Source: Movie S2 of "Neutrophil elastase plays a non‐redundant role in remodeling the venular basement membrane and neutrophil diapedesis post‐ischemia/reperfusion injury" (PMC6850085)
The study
The authors test what neutrophil elastase (NE), a protease made by neutrophils, does in ischemia/reperfusion injury in mice, comparing wild-type with NE-knockout (NE-/-) animals. In the cremaster muscle, blood flow is stopped with a clamp for 30 min and then restored for up to 120 min.

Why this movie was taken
It is the NE-/- recording, the counterpart of a wild-type movie, used to follow leukocyte adhesion and extravasation. The exteriorized cremaster muscle of an anaesthetised NE-/- mouse is filmed by brightfield intravital microscopy, in a single grayscale panel with no fluorescent marker. The field contains a post-capillary venule. The black dots belong to the optical Doppler velocimeter used to measure red blood cell velocity; they are not cells. The movie opens with a title card naming the tissue and genotype. Frame interval, playback speed and scale are not given, and it is unclear how much of the baseline, ischemia and reperfusion periods is shown.

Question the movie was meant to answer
How do leukocytes behave in and around a post-capillary venule of a mouse lacking NE when the muscle undergoes ischemia/reperfusion?

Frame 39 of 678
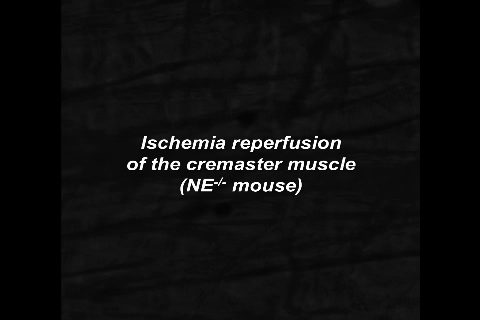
The system is the microcirculation of a living mouse cremaster, a thin muscle in which capillaries drain into post-capillary venules, the main exit site for leukocytes. In such venules, red cells normally stream centrally while some neutrophils roll along the endothelium on selectins. When ischemia and reflow activate the endothelium, probably through oxidants, mast-cell products and chemokines, it presents more adhesion molecules. Rolling neutrophils then arrest through β2 integrins binding ICAM-1, crawl, and cross first the endothelium and pericytes, then the basement membrane, into the tissue.

This mouse cannot make neutrophil elastase, a serine protease stored in azurophil granules and also displayed on the surface of activated neutrophils. Other work has proposed that it cleaves adhesion or matrix proteins and aids passage through the venular wall, though its requirement is debated. The recording therefore asks which steps, adhesion, crossing or migration beyond the vessel, still proceed without it.

For now the tissue shows only its architecture: muscle fibres run as roughly parallel bands beneath the fading title card. The dimmed image resolves no individual leukocyte and no blood flow, so neither the phase, baseline, ischemia or reperfusion, nor the degree of adhesion can be judged yet.

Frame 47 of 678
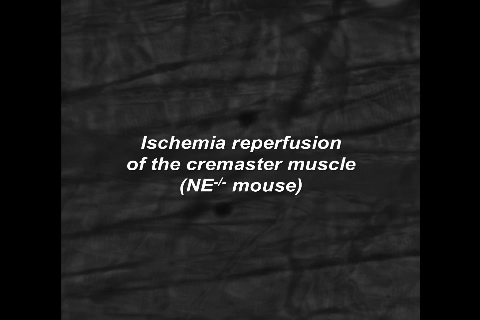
The muscle and its vessels show no biological change over this interval; the tissue brightens only because the title is fading, so this is not returning blood flow.

The anatomy is now easier to read. Fine cross-striations mark the aligned sarcomeres of the skeletal muscle fibres, and the dark lines running along them are probably fibre borders, some perhaps with capillaries, which in muscle typically run parallel to the fibres. The broad, smooth, unstriated band behind the title is probably the post-capillary venule, where hemoglobin in packed red cells would absorb light. A narrower dark vessel descends obliquely across the fibres toward it and may be a tributary delivering blood from the capillary bed, though flow direction is not visible.

No rolling, adherent or extravasated leukocyte can be identified yet, so these frames say nothing about how loss of elastase affects recruitment, and the phase remains unknown.

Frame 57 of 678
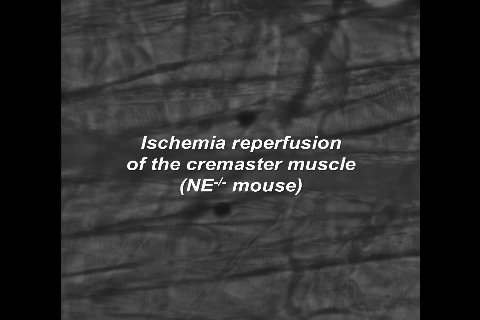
The muscle and vessels show no biological change; the title fade continues to lift the brightness. The fibres hold their position and their sarcomere striations stay aligned, so no contraction is visible in this stretch. That steadiness matters, because a twitching muscle would make slow leukocyte crawling hard to separate from tissue movement.

The probable venule's edge is now clearer where fine lines, perhaps its wall and adjoining connective tissue, border the smooth lumen. Its even interior could reflect red cells streaming too fast to resolve, or simply low contrast, so it does not establish flow. The oblique dark vessel blurs before reaching the venule, leaving its suspected role as a tributary unconfirmed. No leukocyte can yet be distinguished on the endothelium or in the neighbouring tissue, but the dim image cannot rule them out.

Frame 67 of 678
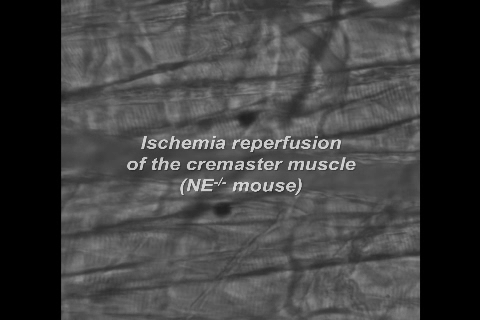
The muscle and its microvessels remain in the same state: striated fibres, vessel borders and branch points hold their positions while the title fades, so neither contraction nor a change in vessel calibre is visible.

The clearer image adds some anatomy. The dark oblique vessel meets or crosses a paler, smooth band, probably a second microvessel at a different depth or carrying fewer red cells in the light path. Below the venule, another dark strand runs across the fibres, possibly a cross-connecting vessel of the capillary network, and a thin double-edged strand runs obliquely toward the venule. That strand could be a capillary, a small nerve or a connective-tissue fibre; no cells are seen moving in it.

The title still covers much of the venule, and no leukocyte can be identified on its exposed wall or in the nearby tissue. This is not evidence that recruitment is absent without elastase.

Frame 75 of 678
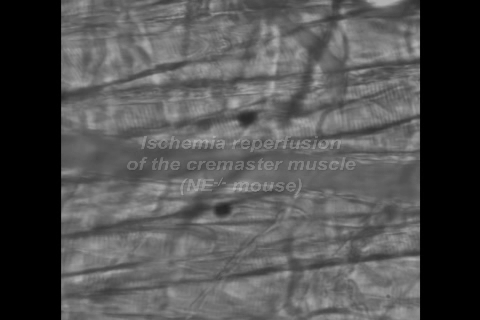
The muscle and its microvessels still show no biological change, but the fading title now exposes most of the venule's lumen. A faint, darker band slants across it, roughly in line with the oblique dark vessel on one side and a dark patch beside the wall on the other. The oblique vessel may therefore pass over or under the venule, which makes my earlier reading of it as a tributary less secure. A stream of red cells entering from a side branch could also darken the lumen this way, and only visible flow would tell these apart.

The lumen is otherwise smooth grey, as expected if red cells blur together in fast flow, though stagnant blood out of focus could look similar. No rounded cell stands out along the exposed wall or among the fibres. With lettering still over the lumen, adhesion in this elastase-deficient mouse cannot yet be scored, and the phase remains unknown.

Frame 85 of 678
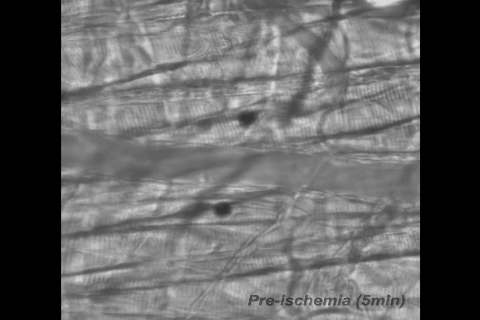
The muscle is in its baseline state, with the clamp not yet applied: the new label reads pre-ischemia (5 min), so this stretch serves as the animal's own reference. That settles the phase I had left open. The fully exposed venule shows no clear rounded cell fixed along its wall and no obvious cluster in the nearby tissue, consistent with little firm adhesion before injury. In other studies, surgical exposure of the cremaster alone induces selectin-mediated rolling, but rolling cells cannot be followed here.

The lumen contains soft, uneven streaks, probably red-cell streams blurred by flow, though no movement or direction can be traced. The dark slanting band continues on both sides of the venule, which favours a vessel crossing at another depth over a tributary. The thin double-edged strand also continues faintly across the lumen, so it probably overlies or underlies the venule, as a nerve, connective-tissue fibre or capillary could.

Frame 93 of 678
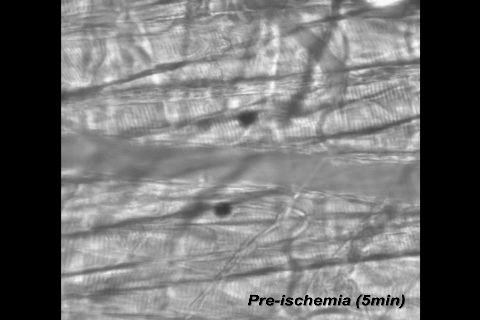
The muscle beside the venule makes a small local shift, the first change in this baseline period. On the side where the thin double-edged strand approaches, a curved, hook-like segment sharpens next to it, while part of a dark strand along the fibres fades. The fibres across the venule hold still, so a general refocusing is unlikely. A slight fibre twitch or relaxation probably tilts this tissue through the focal plane; the fading could also be red cells leaving a capillary, since muscle capillaries often perfuse intermittently, but no passing cells are resolved.

The hook is too thin and continuous with its surroundings to be called a leukocyte; a bent capillary, nerve or connective-tissue fibre fits better. The venule keeps its width, and its streaks barely change, which weakens my reading of them as red-cell streams, though steady laminar flow could look constant. I see no definite adherent or emigrated leukocyte, so this elastase-deficient venule still looks quiet before ischemia.

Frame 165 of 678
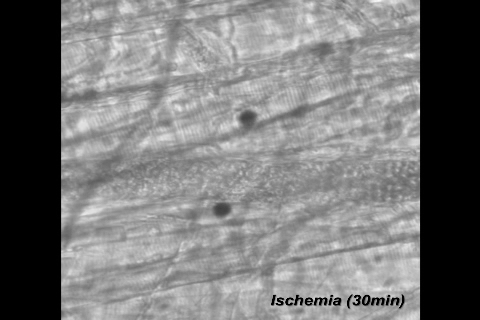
Blood in the venule has stopped: the label now reads ischemia (30 min), and the smooth lumen has given way to grain that is probably individual red cells, held still long enough to be resolved. This supports reading the even grey of baseline as fast flow and argues against stagnant blood then. A granular oblique patch among the fibres may be a second vessel with stalled cells. A more regular dotted pattern toward one end of the venule could be packed red cells, or overlying sarcomere striations.

Baseline stayed steady until one recording dissolved into the other, so the moment of arrest is not shown. Neighbouring vessels and fibres no longer match, so clamping probably displaced the muscle, or another segment was filmed.

In other work, ischemia depletes ATP and primes endothelium for oxidant production at reflow, while halted flow stops leukocyte delivery. No leukocyte can be distinguished among the red cells, so elastase's role remains untested.

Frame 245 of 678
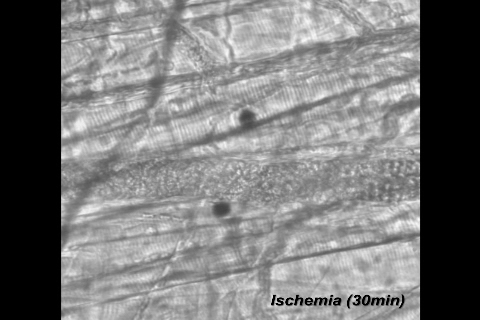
Blood remains stalled in the venule under the clamp: the red-cell grain keeps essentially the same texture, with no streaming or net drift. The granular side vessel among the fibres also holds its pattern, as expected if the arrest extends into smaller vessels. The regular dots at one end of the venule stay within its walls, which favours packed red cells over overlying sarcomere striations. The early sharpening is only the end of the dissolve between recordings.

An oblique dark vessel crossing the venule and a thin double-edged strand resemble the baseline landmarks, but they lie roughly a quarter to a third of the field farther along the venule. This is therefore probably the same venule with the muscle displaced, as clamping could do, although the match is not close enough to be certain.

The fibres and venule width stay steady. A small ring-shaped outline beside the oblique vessel does not move and could be a cell, but nothing identifies it as a leukocyte. With delivery halted, the absence of obvious new adhesion probably reflects stasis, so it cannot be credited to missing elastase.

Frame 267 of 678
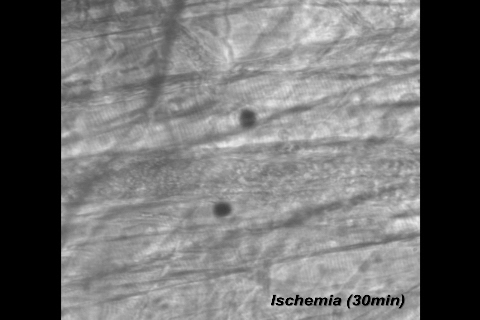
The venule's blood stays stalled for as long as its red cells can be followed: their grain keeps its place while losing contrast, without streaming or drifting. This fading is not the return of flow. The stalled side vessel, the oblique vessel and the sarcomere striations all fade in place too, while a second set of fibre borders and dark strands emerges through them, so the ischemia recording is probably dissolving into the next one. A muscle twitch or loss of focus would shift or blur the tissue rather than superimpose two sets of structures.

The moment when flow resumes, and with it leukocyte delivery and the oxidant burst known from other reperfusion studies, is therefore not captured here. Faint ring-like outlines beside the venule may be cells in the incoming recording, but they cannot yet be called leukocytes or placed inside or outside a vessel. Leukocyte recruitment without elastase remains untested.

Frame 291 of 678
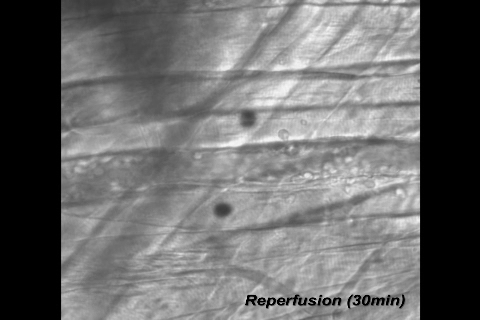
Leukocytes now line the venule of this elastase-deficient mouse after 30 min of reperfusion, according to the new label. Rounded, refractile cells, probably mostly neutrophils, cluster along one wall and gather more sparsely along the opposite wall farther along the vessel. The clearest ones keep their places as the dissolve clears, which suggests firm adhesion, although the stretch is too short to exclude slow crawling. The dense red-cell grain has given way to a smoother lumen, consistent with restored flow.

Reflow probably delivered these cells to endothelium activated by oxidants and chemokines, where β2 integrins could arrest them on ICAM-1. Adhesion therefore appears possible without elastase, but the cut hides its onset and neighbouring fibres differ, so the same segment may not be shown.

The ring-like outlines noted earlier do belong to this recording. One rounded body lies just outside the wall, and fainter ones border the crowded side; they could be emigrated leukocytes, but no crossing is visible.

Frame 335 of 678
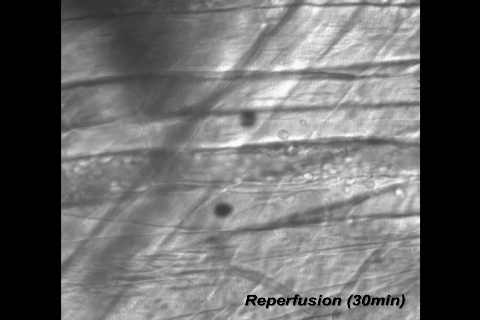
Leukocytes along the elastase-deficient venule stay firmly attached while blood flows past them. With focus steady through nearly all of this stretch, the lumen changes from moment to moment about six times more than the surrounding muscle, whereas the red-cell grain under the clamp moved hardly more than the muscle did. Moving blood is the simplest cause, and a narrower oblique vessel among the fibres flickers in the same way, so perfusion is not confined to the venule.

Against that stream, the brightest cells in the crowded group hold their positions, and so do the cells of the sparser group on the opposite wall, including the isolated cell farther along it. Holding position against shear favours integrin-mediated arrest over rolling and strengthens the case that firm adhesion can occur without elastase. Slow crawling could still be missed in so short a stretch.

The rounded body just outside the wall and its smaller neighbour stay put, so they show no migration through tissue. No cell visibly crosses the wall, but this short stretch cannot show whether crossing is impaired.

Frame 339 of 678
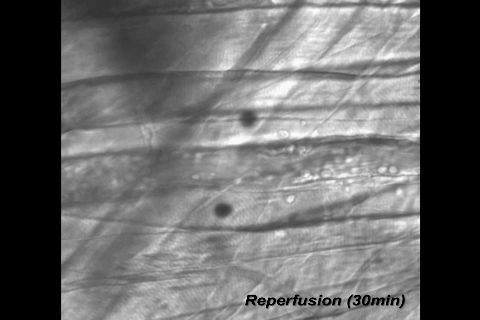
The leukocytes do not visibly relocate in this brief interval; a change of focal depth shows how they are spread around the elastase-deficient venule. Two rounded cells by the crowded wall turn from soft blobs into crisp, paired outlines without changing place, so they are probably adherent rather than newly arrived. Cells at the far end of the venule blur at the same time, as do some fibre details, so their fading is not detachment.

Outside the vessel, the rounded body now shows internal texture, as a granulocyte's lobed nucleus or granules might. A similar cell sharpens beyond the crowded wall, where only a faint outline lay before. If these are leukocytes in the tissue, some emigration without elastase would be possible, but resident cells such as mast cells or macrophages remain alternatives, and no crossing is seen.

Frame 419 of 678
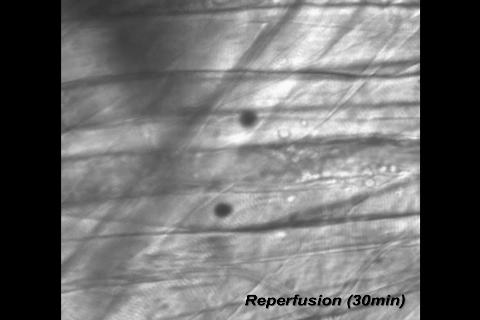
Leukocytes are still joining the elastase-deficient venule at 30 min of reperfusion, while most of those already attached stay where they are. At least one rounded cell slides about one cell diameter along the inside of the crowded group, toward the oblique vessel, slowing as it goes. This is how a rolling cell comes to arrest: selectin bonds slow it, and integrins probably then hold it. The direction suggests that blood runs toward the oblique vessel.

Focus passes through several depths in this stretch, so many rounded cells appear and fade without moving. When it returns to a depth seen earlier, however, two or three round cells lie in the mid-part of the venule near the less crowded wall where there were none before, which favours new arrivals over refocusing. The clearest pair by the crowded wall reappears in place, as expected of arrested cells. Recruitment and firm adhesion therefore both proceed without elastase.

Outside the venule, the rounded body and its smaller neighbour hold position. Another cell just beyond the crowded wall comes into view without travelling there. These may be emigrated leukocytes, but the curved wall makes depth uncertain and resident cells remain possible. No cell visibly crosses, so elastase's role in transmigration is still unresolved.

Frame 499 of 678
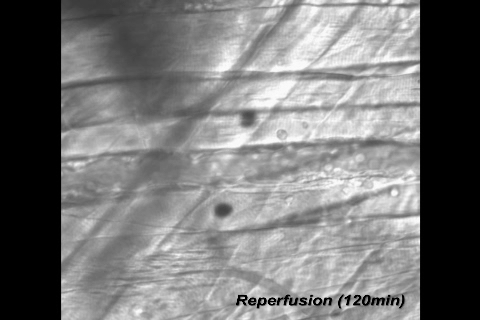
Leukocytes still adhere along the elastase-deficient venule at the label's 120 min of reperfusion, so arrest without elastase appears lasting, but some cells are now visibly on the move. The late recording dissolves in gradually before the label switches, so its cells fade into view already in place and belong to the later time; this is a cut, not recruitment seen happening.

Once the new recording is clear, a pale round cell in the lumen edges roughly half a cell diameter toward the oblique vessel, and a second round cell settles beside the crowded wall. Slow rolling or crawling against the endothelium would look like this. Fewer bright round cells stand out along the crowded wall than at 30 min, though the focal depths do not match well enough to call this a loss.

The rounded body outside the wall and its smaller neighbour occupy the same spots at both labelled times, which weakens my reading of them as emigrated neutrophils: over 90 min these would probably move, so resident cells or lipid droplets fit better. The bright body beyond the crowded wall lies within about half a cell diameter of one seen at 30 min. With no clear rise in tissue cells near the vessel, the pattern suggests adhesion with little onward emigration, but crossing may be missed and only the wild type can show whether elastase matters.

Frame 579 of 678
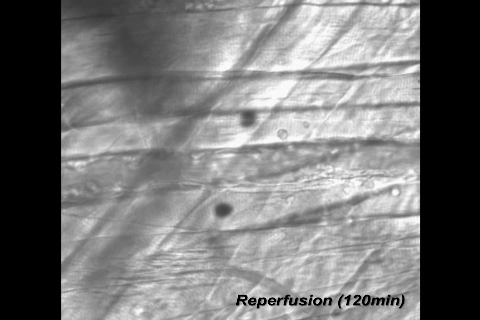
A leukocyte rolls along the elastase-deficient venule at 120 min of reperfusion and then comes to rest. The pale round cell in the lumen first creeps toward the oblique vessel, covering about one cell diameter, then speeds up and crosses to the crowded wall, where it probably is the crisp, ring-shaped cell that stops there. The whole path is about three to four cell diameters. Alternating slow creep, a quick slide and arrest is expected of a leukocyte held by short-lived bonds under flow and then by firmer β2-integrin binding.

A second round cell, already beside the crowded wall, crawls along it in the same direction by about one cell diameter. Both cells probably move downstream. Fixed outlines at the wall, the fibres and the bodies outside the vessel keep their places, so tissue drift does not explain this. The slight sharpening of ring-shaped cells at the far end is a small focus change.

Other outlined cells at the crowded wall persist, so adhesion, rolling and probably crawling all proceed without elastase. The rounded body, its smaller neighbour and the bright body beyond the wall stay put, and no cell visibly crosses. Out-of-focus emigration would be missed.

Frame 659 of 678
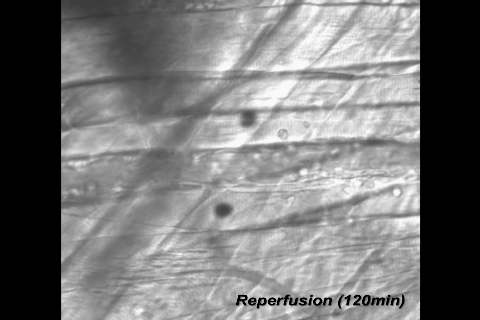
A resting leukocyte lets go and moves on along the elastase-deficient venule. The ring-shaped cell at the crowded wall holds still for the first third of this stretch, then leaves, passes the second round cell beside it, and probably is the bright cell that settles farther along the wall toward the oblique vessel. It travels almost three cell diameters, most of it in a short slide, and then slows to a creep. The passage is crowded and blurred, so an exchange of identity between neighbours remains possible.

The second cell crawls only a fraction of a cell diameter, while other cells at the wall do not move. Leukocytes in the same few micrometres of wall are therefore in different states: firmly arrested, crawling slowly, or rolling in steps. The lumen beside them keeps flickering with blood flow, which would drag a loosely bound cell in this direction. Arrest without elastase is thus reversible in at least one cell.

The rounded body, its smaller neighbour and the bright body beyond the wall still do not move, and no cell visibly crosses. Without elastase, leukocytes evidently stay at or move along the vessel wall, but whether their exit is impaired needs the wild-type comparison.

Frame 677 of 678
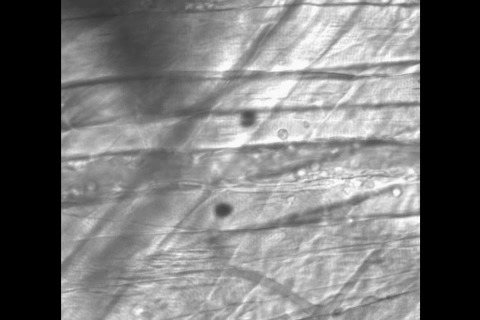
Most leukocytes remain attached to the elastase-deficient venule as the recording ends, while the cell that last slid along the wall is slowing to a stop. It edges less than half a cell diameter farther toward the oblique vessel, each step shorter than the last, while a close neighbour and the bodies outside stay fixed. A rolling cell that is arresting again, or one that has begun to crawl, would both do this; a longer recording would be needed to tell them apart.

Focus is nearly constant, and the lumen beside these cells still changes far more than the surrounding muscle, so blood is flowing and the attached leukocytes are resisting its shear.

The rounded body, its smaller neighbour and the bright body beyond the wall do not move, and no cell crosses. Overall, adhesion, stepwise rolling and probably crawling proceed without elastase, while little emigration is evident. Attributing that to elastase loss requires the wild-type movie and counts across animals.

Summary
Post-capillary venules are the main exit for leukocytes. In other studies, reflow after ischemia activates their endothelium, so leukocytes arrest through β2 integrins, crawl and cross the wall. This movie joins short recordings from one NE-/- mouse.

At baseline (label: pre-ischemia, 5 min; by frame 85), the venule had an even lumen and no definite adherent leukocyte. Under the clamp (label: ischemia, 30 min; frames 165 to 267), red cells became resolvable as stationary grain, showing that flow had stopped. The onset of reflow was not filmed.

By 30 min of reperfusion (frames 291 to 419), rounded, refractile cells, probably mostly neutrophils, crowded the wall and held position while the lumen flickered with flowing blood. At least one cell slid and slowed, and a few more appeared. At 120 min (by frame 473 to 677) cells still lined the wall. One probably moved in steps over about six to seven cell diameters, stopping once on the way, and a second crawled more slowly. Both moved toward the oblique vessel. Bodies outside the venule stayed put, and no cell visibly crossed.

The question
The movie answers partly. Without NE, leukocytes adhere against flow after reperfusion (frames 291 to 335), keep arriving (frames 379 to 409), and roll, rest and creep along the wall at 120 min (frames 477 to 677). NE is therefore not strictly required for adhesion or movement along the endothelium.

Little emigration is evident: the bodies outside the wall do not travel, and no clear increase in tissue cells near the vessel appears between 30 and 120 min. In the paper's wild-type cremaster movie, about ten bright rounded cells lie in the muscle around the venule at 120 min, many more than at 30 min. In its mesentery movie, the tissue beside the venule also holds many more such cells in the wild type than in NE-/-. In another laboratory's wild-type cremaster, 30 min of ischemia and 120 min of reperfusion raised transmigrated leukocytes from about 8 to 30 per 10^4 µm² [PMC3043096]. The contrast fits a block after adhesion. It remains one field per genotype, and brief clips, shifting focus and uncertain segment identity could hide crossing, so counts across animals are needed.

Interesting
One leukocyte alternates between creeping, sliding and resting (frames 477 to 677), so arrest here can be reversible. I am fairly sure of the movement, less sure that it is one cell throughout, because it passes close neighbours. It could be a rolling cell held by weak integrin bonds, or one failing to find an exit. Labelled neutrophils tracked for longer in both genotypes, with and without Mac-1 or LFA-1 blockade, would tell.

Leukocytes crowd one stretch of one wall rather than lining the venule evenly (clearest in frames 291 to 419). This could mark a local patch of ICAM-1, chemokine or low shear. I am moderately sure of the clustering, less so of its extent because focus varies. ICAM-1 and chemokine staining, with flow mapping in three dimensions, would test it.

A ring-shaped body and a smaller neighbour outside the venule occupy the same places at 30 and 120 min (frames 291 to 677). They could be resident cells, lipid droplets or leukocytes stalled after exit. Their immobility is clear; their identity is not. Ly6G, mast-cell, macrophage and lipid labels would separate these.

